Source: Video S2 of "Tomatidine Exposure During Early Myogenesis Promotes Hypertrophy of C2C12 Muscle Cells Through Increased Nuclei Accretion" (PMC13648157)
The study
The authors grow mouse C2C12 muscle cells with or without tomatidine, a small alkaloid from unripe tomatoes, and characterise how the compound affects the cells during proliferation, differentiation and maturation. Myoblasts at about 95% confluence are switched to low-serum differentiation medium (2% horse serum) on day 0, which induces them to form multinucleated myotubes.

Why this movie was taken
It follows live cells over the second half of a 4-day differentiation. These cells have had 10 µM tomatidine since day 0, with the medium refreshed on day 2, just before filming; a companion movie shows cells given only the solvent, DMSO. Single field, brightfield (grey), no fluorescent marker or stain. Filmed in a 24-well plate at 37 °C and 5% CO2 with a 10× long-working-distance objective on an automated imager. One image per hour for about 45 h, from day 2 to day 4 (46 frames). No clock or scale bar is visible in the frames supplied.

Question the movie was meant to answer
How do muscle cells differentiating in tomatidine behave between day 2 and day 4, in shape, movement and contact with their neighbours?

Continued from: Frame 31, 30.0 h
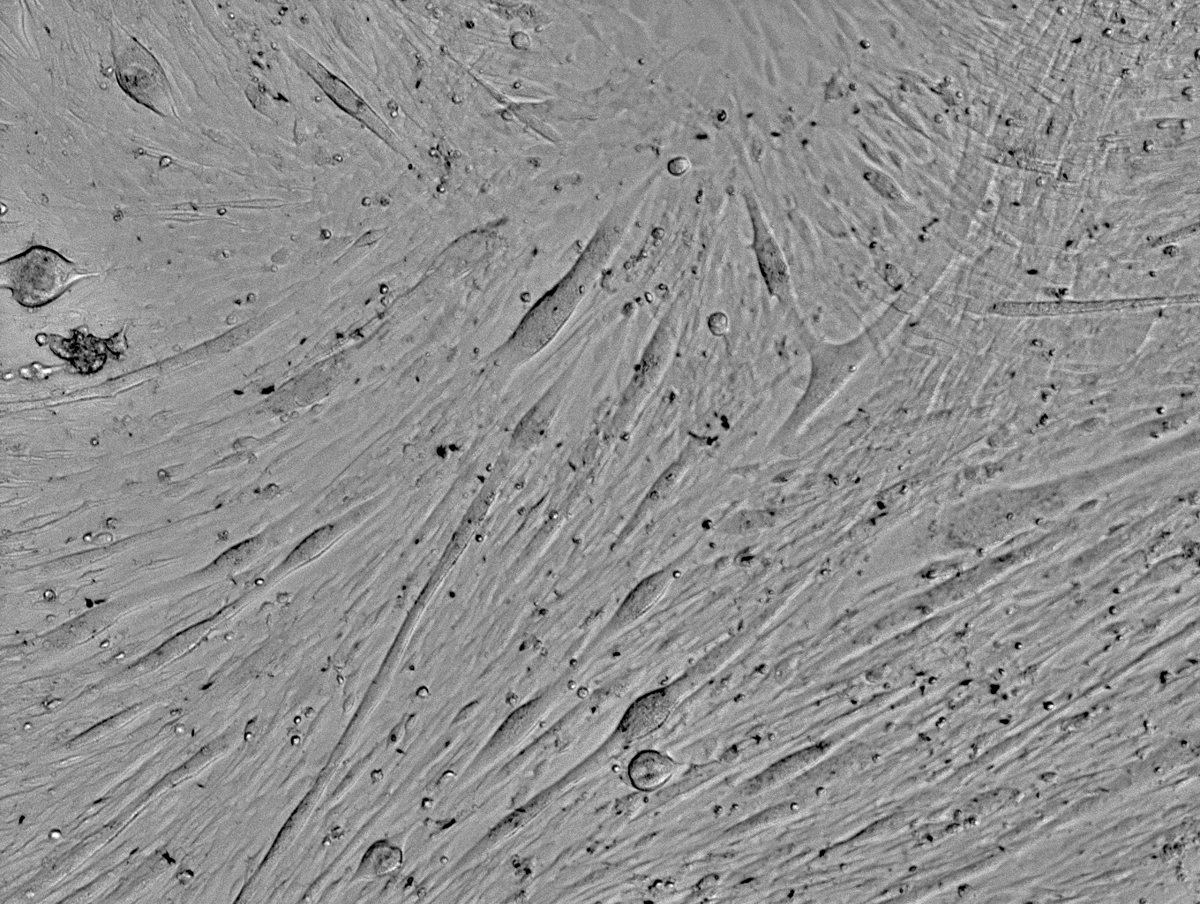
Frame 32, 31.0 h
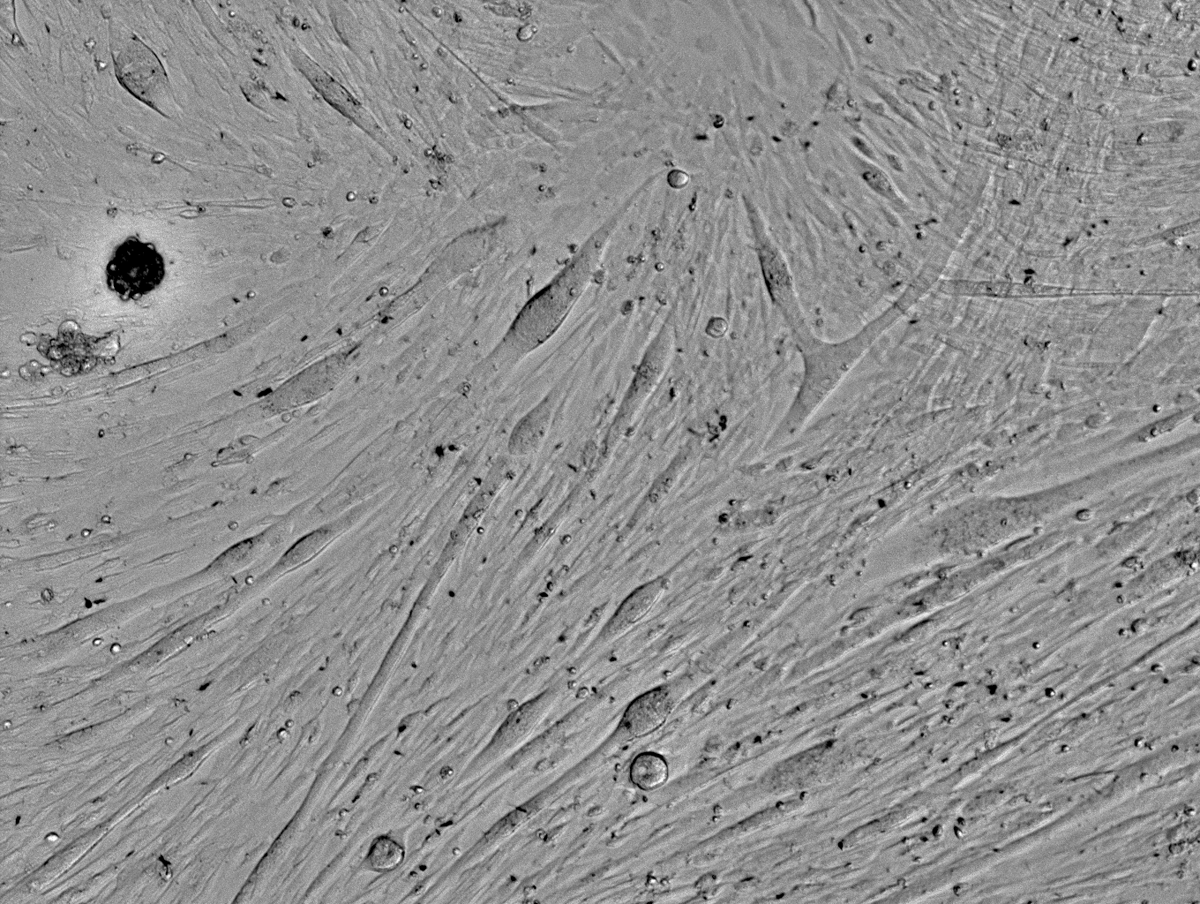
A second cell at the left edge now appears to die, and abruptly. The swollen body that was smooth and anchored by drawn-out tips at 30 h is gone, and about a body-length inward, on the side its visible tip pointed to, lies a compact, very dark sphere studded with blebs. Most likely its outer anchorage gave way, tension pulled it toward the remaining attachment, and the cortex blebbed as the cell condensed. That resembles apoptosis, but the hourly gap cannot exclude a floating dead cell drifting in. Its wholeness at 30 h was therefore not a sign of recovery. The neighbouring clump turns paler and balloons into clear blisters, probably as dying membranes lose control of water and ions.

The lower-centre sphere withdraws its tip and is fully round again, so its respreading did not hold. Elsewhere the sheet stays attached. The three-cornered cell keeps spreading, with a longer arm toward the crossing straps, while the putative myotubes remain extended.

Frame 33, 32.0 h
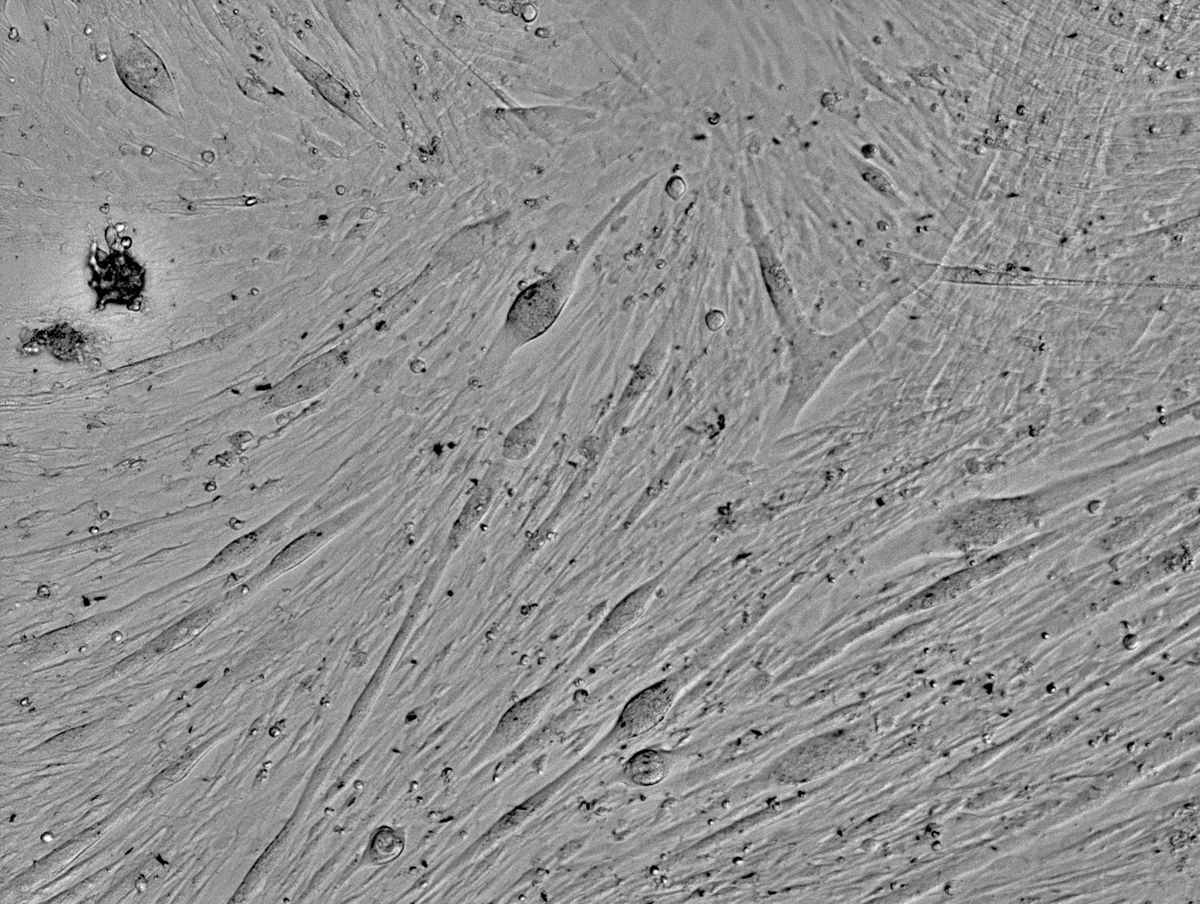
The two dead cells at the left edge go on breaking down, each at a different stage. The dark sphere loses its round outline and becomes a ragged clump, with clear blisters and stalk-like strands projecting mainly from one side. This fits blebbing that progresses to loss of membrane integrity, and makes death firmer than at 31 h, although apoptosis and secondary necrosis cannot be separated. The older clump loses most of its clear blisters and sinks into a flat granular remnant, probably because they burst or detached. The neighbouring straps stay extended, so the deaths remain local.

Elsewhere living cells keep shifting between tension and spreading. The fan's thick strap gathers into a shorter, rounder bulge while keeping its long tapered end, and the broad strap in the right-hand stream regains a compact, sharply edged granular end. The three-cornered cell flattens further. The lower-centre sphere again shows a faint point on one side, so its failed respreading was not final.

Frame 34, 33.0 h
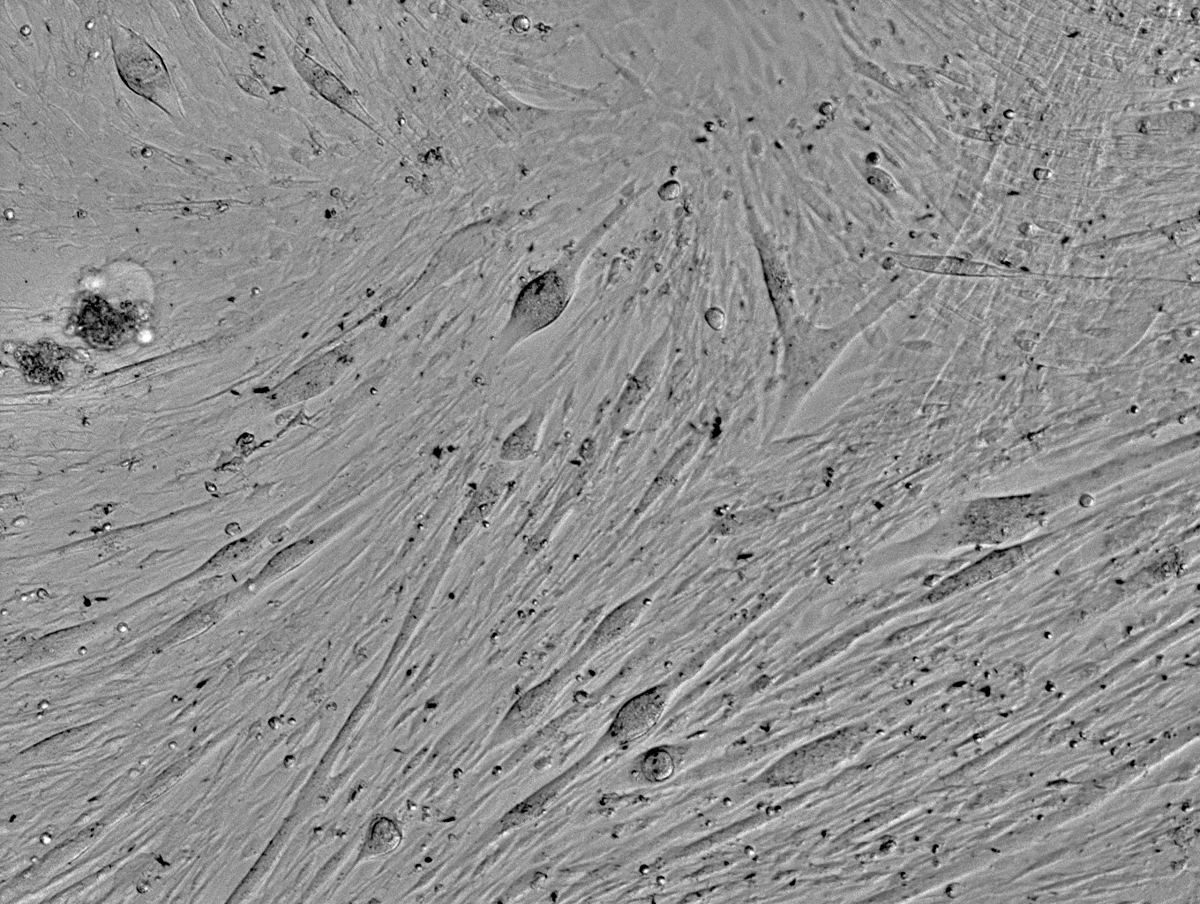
The second dying cell at the left edge now probably loses its membrane barrier. Its dense, ragged clump turns paler and grainier within an hour, and a large, thin-walled clear blister balloons from one side with smaller ones around it. Water entry and leakage of cytoplasm would explain both changes, since a diluted cell refracts less light. Its older neighbour went through a similar clear-blister stage at 31 h, so the two deaths probably follow a similar course about two hours apart. The older remnant is again a compact, granular clump, so the flattening I described at 32 h was not its final collapse. The straps beside them remain extended.

Living cells keep adjusting their shape. In the right-hand stream, a long granular strap draws into a shorter spindle, probably under contraction, while at the stream border a narrow strap gains a distinct tapered body with a thin tail. The fan's bulge and the three-cornered cell change little.

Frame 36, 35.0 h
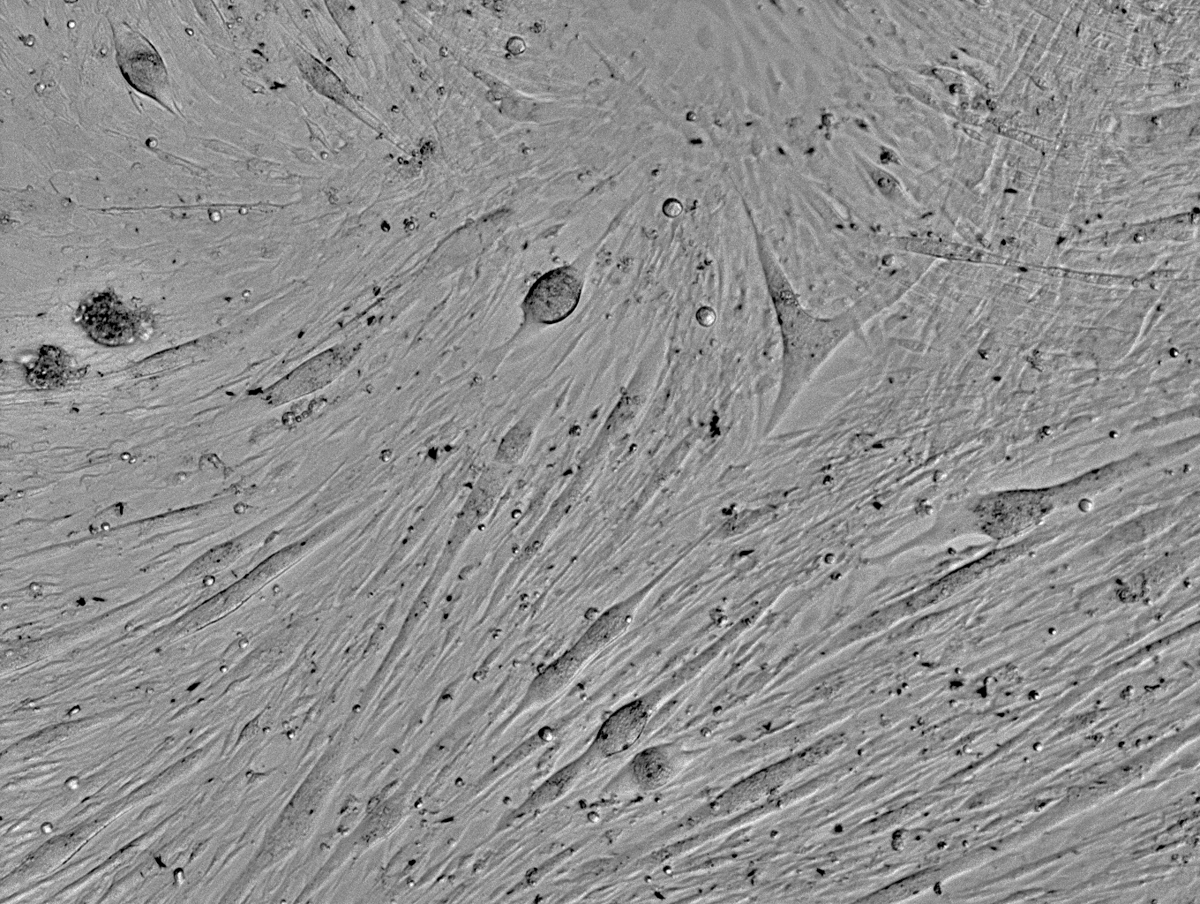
Respreading now outweighs contraction in the lower streams. The lower-centre sphere draws out a process by 34 h and by 35 h lies flatter and grainier, tapering at both sides; the rounded cell further left flattens back into the sheet in the same two hours. Renewed adhesion and protrusion would explain both, and make death at this stage unlikely for either. The contracted spindle in the right-hand stream also lengthens into a strap again.

Two bulges lying end to end in the lower centre become one continuous, thick body by 34 to 35 h. This is the best fusion candidate so far, but contents shifting within one existing myotube, or close overlap, would look alike without membrane or nuclear labels.

Tension still wins elsewhere: the fan's bulge rounds up and its long upper process fades, leaving a lower tail, while the three-cornered cell gains sharper, more concave edges. At the left edge, the large clear blister is gone by 34 h, probably burst or shed, leaving two compact remnants.

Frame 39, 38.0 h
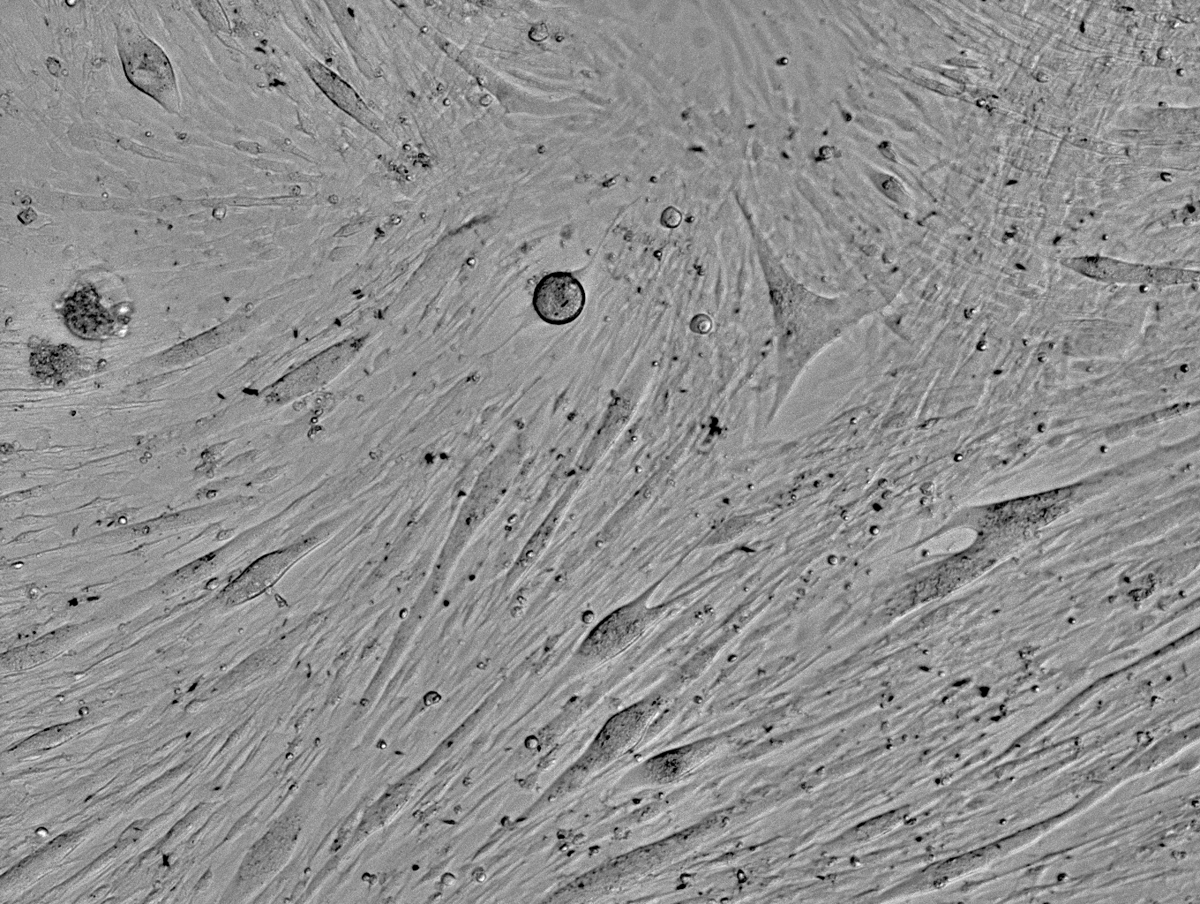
Anchorage gives way abruptly in some long cells, while others join. In the right-hand stream, the granular strap and the broad strap's granular end are still divided by a sharp edge at 36 h. By 37 h that edge is gone and one continuous outline runs from one to the other around a clear gap; by 38 h the strap has shortened and broadened against it. So quick a loss of the boundary fits fusion, but one cell sliding over the other would look alike.

Near the stream border, the strap crossing its neighbours stays extended through 37 h, then recoils toward the right edge by 38 h as a short, thick spindle. Probably one end released and actomyosin tension pulled in the rest. The fan's bulge loses its last tail in the same hour and becomes a sphere, which earlier recoveries show need not mean death. The longest strap in the lower left fades along its middle while granular material collects toward its lower end, so even a stable putative myotube redistributes its contents.

The fusion candidate in the lower centre contracts into one compact spindle by 37 h without separating again, consistent with a single cell but not proof of merger. Beside the neighbouring thick spindle, the former sphere spreads into a spindle, confirming recovery. The later-dying cell at the left edge blisters again, so its membrane breakdown continues.

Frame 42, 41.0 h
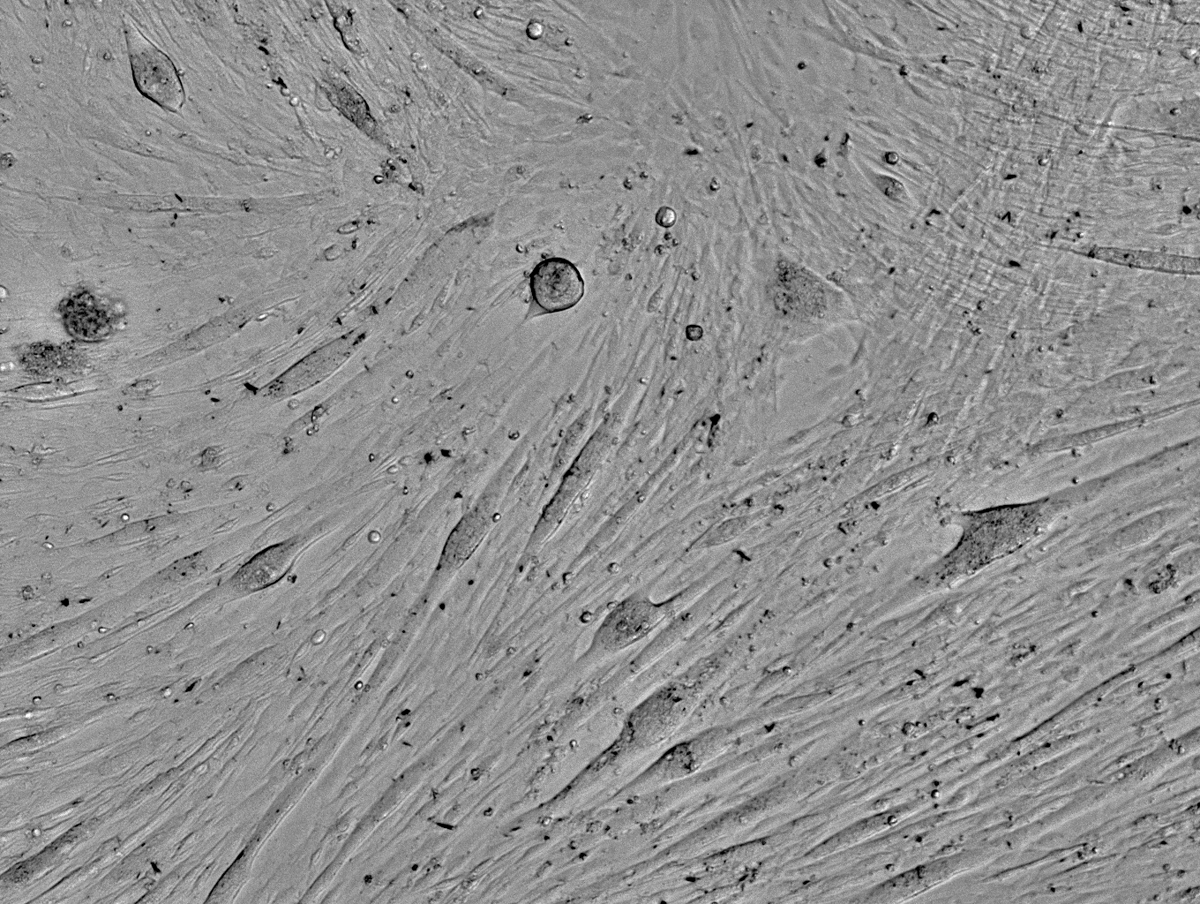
Two granular bodies in the right-hand stream now behave as one cell, making this the strongest fusion candidate so far. At 38 h they enclosed a clear gap; by 39 h the gap opens into a bay, and by 40 to 41 h one continuous, granular wedge remains, with a smooth concave edge between its corners. Such an edge fits a shared cortex under tension. A single branched cell pulling in one arm, or tight overlap, remains possible without membrane or nuclear labels.

The three-cornered cell stops holding its wide spread: its long arms fade by 40 h and the body is a compact granular triangle by 41 h, probably because peripheral adhesions released or thinned. A flat strap in the centre likewise gathers into a spindle by 40 h, keeping its long tail.

Other cells re-anchor. The fan's sphere puts out a short point by 41 h, and the recoiled strap at the right edge becomes slimmer again. At the left edge, the later-dying cell's clear blister shrinks, leaving a dense clump, while neighbouring straps stay attached.

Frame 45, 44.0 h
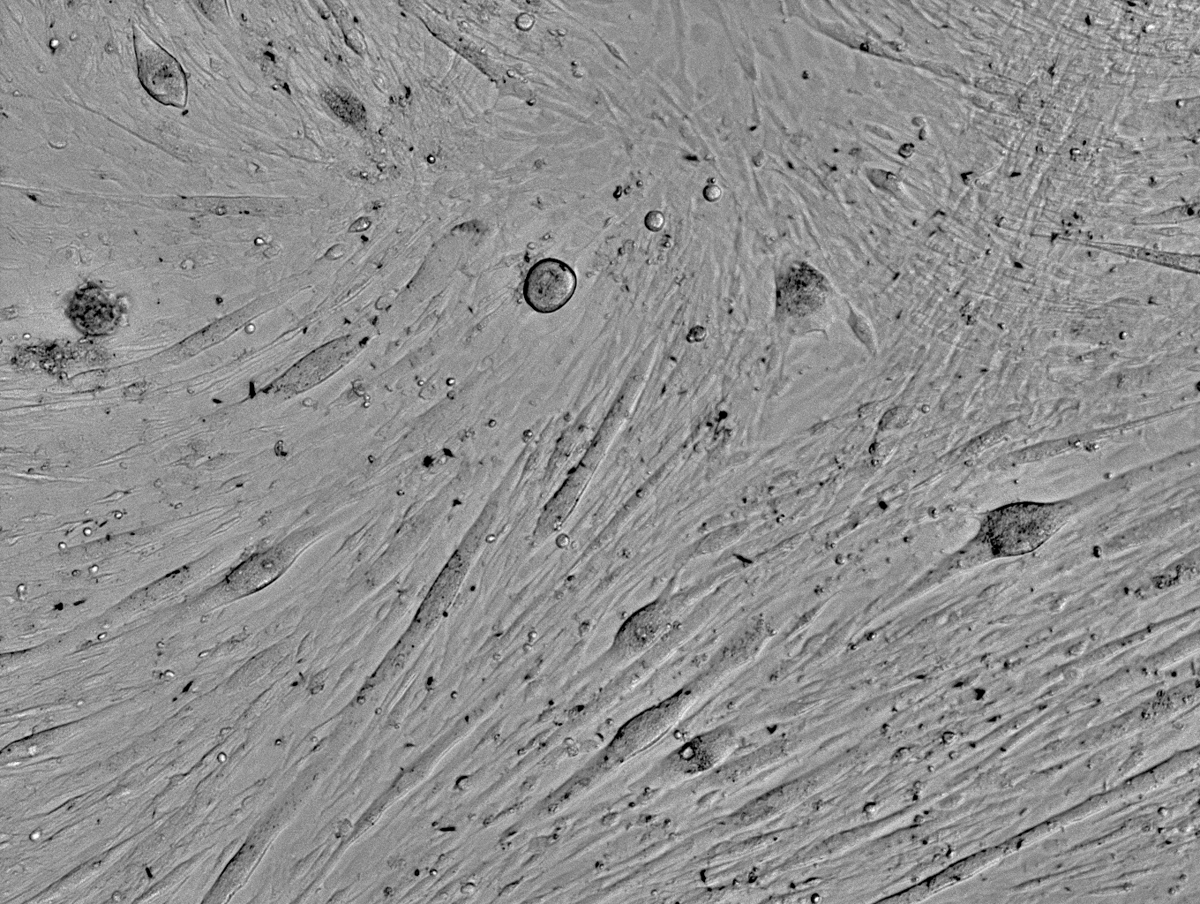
Several cells shift back toward contraction while staying in the sheet, and the right-hand fusion candidate continues to behave as one body. It keeps its wedge shape until 42 h, then loses its free corner and by 43 to 44 h is a dense, sharply edged oval, still tapering along the stream. Release of one adhesion under actomyosin tension would explain this. A shared cortex fits, but a single branched cell pulling in its arm would look the same, so fusion remains unproven.

The former three-cornered cell darkens from 42 h and is a compact, rounded granular body by 43 h. The fan's sphere loses its short point by 42 h, so that re-anchoring did not hold. One lower-centre body also sharpens into a spindle.

The central spindle does the opposite, lengthening steadily along its tail into a long strap by 44 h; guidance by its aligned neighbours probably helps. The remains at the left edge persist without spreading damage to nearby straps.

